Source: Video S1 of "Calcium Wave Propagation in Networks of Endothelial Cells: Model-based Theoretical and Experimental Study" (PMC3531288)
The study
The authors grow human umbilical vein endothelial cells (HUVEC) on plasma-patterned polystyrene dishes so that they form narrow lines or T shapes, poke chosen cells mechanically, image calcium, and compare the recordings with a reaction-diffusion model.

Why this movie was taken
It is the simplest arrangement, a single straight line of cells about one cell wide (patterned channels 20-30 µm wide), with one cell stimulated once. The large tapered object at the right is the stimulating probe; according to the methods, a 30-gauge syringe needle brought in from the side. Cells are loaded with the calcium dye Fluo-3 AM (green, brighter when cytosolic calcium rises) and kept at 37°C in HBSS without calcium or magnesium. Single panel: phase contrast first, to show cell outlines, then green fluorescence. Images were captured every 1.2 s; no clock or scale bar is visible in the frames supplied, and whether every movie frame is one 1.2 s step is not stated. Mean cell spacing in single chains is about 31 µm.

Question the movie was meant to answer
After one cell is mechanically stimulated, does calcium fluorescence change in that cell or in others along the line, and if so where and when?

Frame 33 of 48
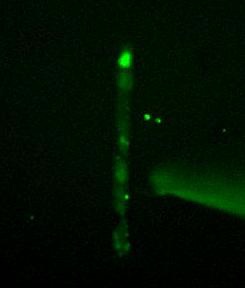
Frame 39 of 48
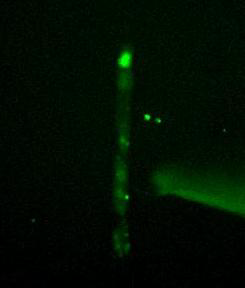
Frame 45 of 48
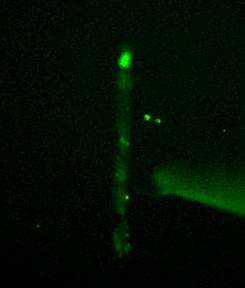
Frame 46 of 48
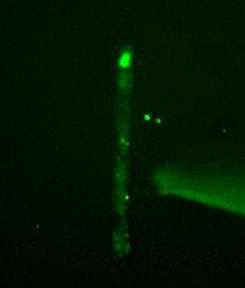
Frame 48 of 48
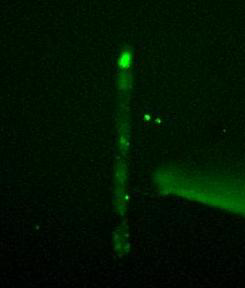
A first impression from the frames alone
Late calcium rise in one part of the poked segment, without contact and without spread. Seen: after a long smooth decline, Fluo-3 jumps at one site in a single frame (about two-thirds, as measured in the notes) with the needle clear, then fades by about frame 45. The upper oval patch and all other cells keep fading, so illumination does not explain it. Known: a cluster of IP3 receptors can reopen as the ER refills, and an injured membrane can leak. Inference: the chain relayed the first rise but not this one, so there may be a release threshold for cell-to-cell relay, or neighbours still refractory. A single event with an unknown cause.

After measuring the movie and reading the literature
One neighbouring cell flickers again, alone
After the calcium wave set off by poking a line of vessel-lining cells had died down, one cell beside the poked cell brightened once more for a few frames and no other cell clearly followed; what caused it is unknown.

When one endothelial cell in a line is poked, calcium rises there and travels both ways along the line. The reported observation is that, long after this wave has faded, one place lights up again. What caused it cannot be tested here; that it happened can.

It is real, once. At frame 39 the core of the patch rises 77% over the preceding four frames in a single step, then declines over several frames. The other six boxes along the chain, the cell-free bead and the needle change by -7% to +2%. No other late place and time along the chain comes close: the largest of 675 is +0.175. Bead and debris show no drift or focus change, and the illumination steps fall elsewhere.

The location needs correcting. The patch is a dome with a flat lower edge, matching the outline the authors drew for cell 3, the neighbour of poked cell 4. It is a transient across a neighbouring cell, not a hot spot in one poked segment. The needle image overlapped the top of cell 3 and the paper gives both cells the same response time, so cell 3 may have been touched too; that is inference.

The paper does not show it. Figure 4C ends at about 30 s. The event is at least 31 s after stimulation, and decay curves suggest nearer 50 s. The cited refractory stage is about 30 s, so a second firing agrees with it and differs only from the model, which forbids any.

Several measurements are untidy. A codec-block edge crosses the patch. The dim neck below cell 2 rose slightly at frame 40, and cell 2 ended 8-16% above its extrapolated decay, so weak or slow spread is not excluded.

The cause is open. An ordinary solitary store-release spike is simplest. A serious rival is a faint strand from cell 3 to the needle, as Video S2 shows clearly. But the needle was not moving outward at the rise and crept slightly inward afterwards, and similar outward creeps produced nothing. A leak is not excluded. A threshold for relay is untested: the second rise was about 30% of the first and neighbours may have been refractory.

None of three other movies shows a second solitary firing, though they are short. Repeat firing is known in wounded corneal endothelium and in histamine-treated HUVEC networks. This is one new case of a known kind, useful mainly as a caution about traces cut at 30 s and needles left nearby.

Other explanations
1. Tether re-stimulation (about 30%). For: a faint oblique ridge runs from the right flank of cell 3 (about y189, x133) to the needle foot (about y193, x147), best score 3.0-6.3 from frame 13 on against left-side control maxima of 1.2-2.3; the needle had moved outward about 1-1.6 px between frames 34 and 37; Video S2 plainly shows strands between a withdrawn needle and its poked cell. Against: the path lies beside the codec-block edge at y192 and the needle halo, and frames 5-6, before contact, already score 2.54 at another position, so the strand is probable, not proven; the needle did not move outward at 38-39 and crept slightly inward, 152.1 to 151.3 px, at 40; outward shifts at 25-28 and 44-45 gave no rise; the S2 cell with strands did not re-fire.
2. Illumination, focus, drift or codec (about 3%). Against: controls flat, rounded patch, multi-frame decay. For: a block edge crosses the patch. Illumination steps exist at 34-35 and 45-46 but are field-wide.
3. Drifting particle (about 2%). Against: the increment fills the cell outline and stays fixed; the particle followed is far away at lower left.
4. Small membrane leak. For: the needle image overlapped cell 4 and the top of cell 3 during contact. Against: fast onset and decay in nominally calcium-free buffer. Not excluded.
5. Back-diffusion hump as in the authors' model. Against: neighbours were low and falling; the paper calls it a model artefact not observed experimentally.

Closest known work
Nearest opened: PMC6409003 (passages). Wounded bovine corneal endothelial cells show IP3-mediated calcium oscillations during the injury wave, reduced by EGTA. Same: repeat firing after mechanical injury. Differs: corneal monolayer, repeated peaks, mostly with calcium.
PMC4873241 (opened, passages). HUVEC in patterned networks, Fluo-3, overlapping authors; histamine causes irregular oscillations with no apparent synchrony between neighbours. Differs: histamine, not a poke.
PMC3851245 (search abstract only). Injured rat aortic endothelium has long-lasting calcium entry through connexin hemichannels. Differs: sustained entry.
PMC3542404 (same group, confined endothelial structures): not in the open collection, so not compared; it could contain this.
PMC3531288: source, opened.
Left as new: only a single instance, one solitary second transient in a neighbour after one poke in a nominally calcium-free single-file chain. Seven searches, mainly titles and abstracts, found no report of it; weak evidence.

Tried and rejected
Illumination, drift, focus and drifting-particle explanations were tested and rejected. Sub-pixel edge tracking for a tug on cell 3 at frame 39 was inconclusive, because the half-maximum edge moves with brightness. The floating particle was too noisy as a clock. A time-locked needle tug was not established, and came out mostly against: outward moves precede the event by 2-4 frames, occur without events elsewhere, and the needle crept inward at 40. A second rise in Videos S2-S4 was sought by the same scan; later hits were judged from the sheets to be needle-edge pixels, first wave arrivals or a passing particle. Small hits at the needle edge in the main movie at 39-40 fit that inward creep. One registration call failed on a library argument and was redone. Not possible here: drug, buffer, replicate or raw-frame tests.

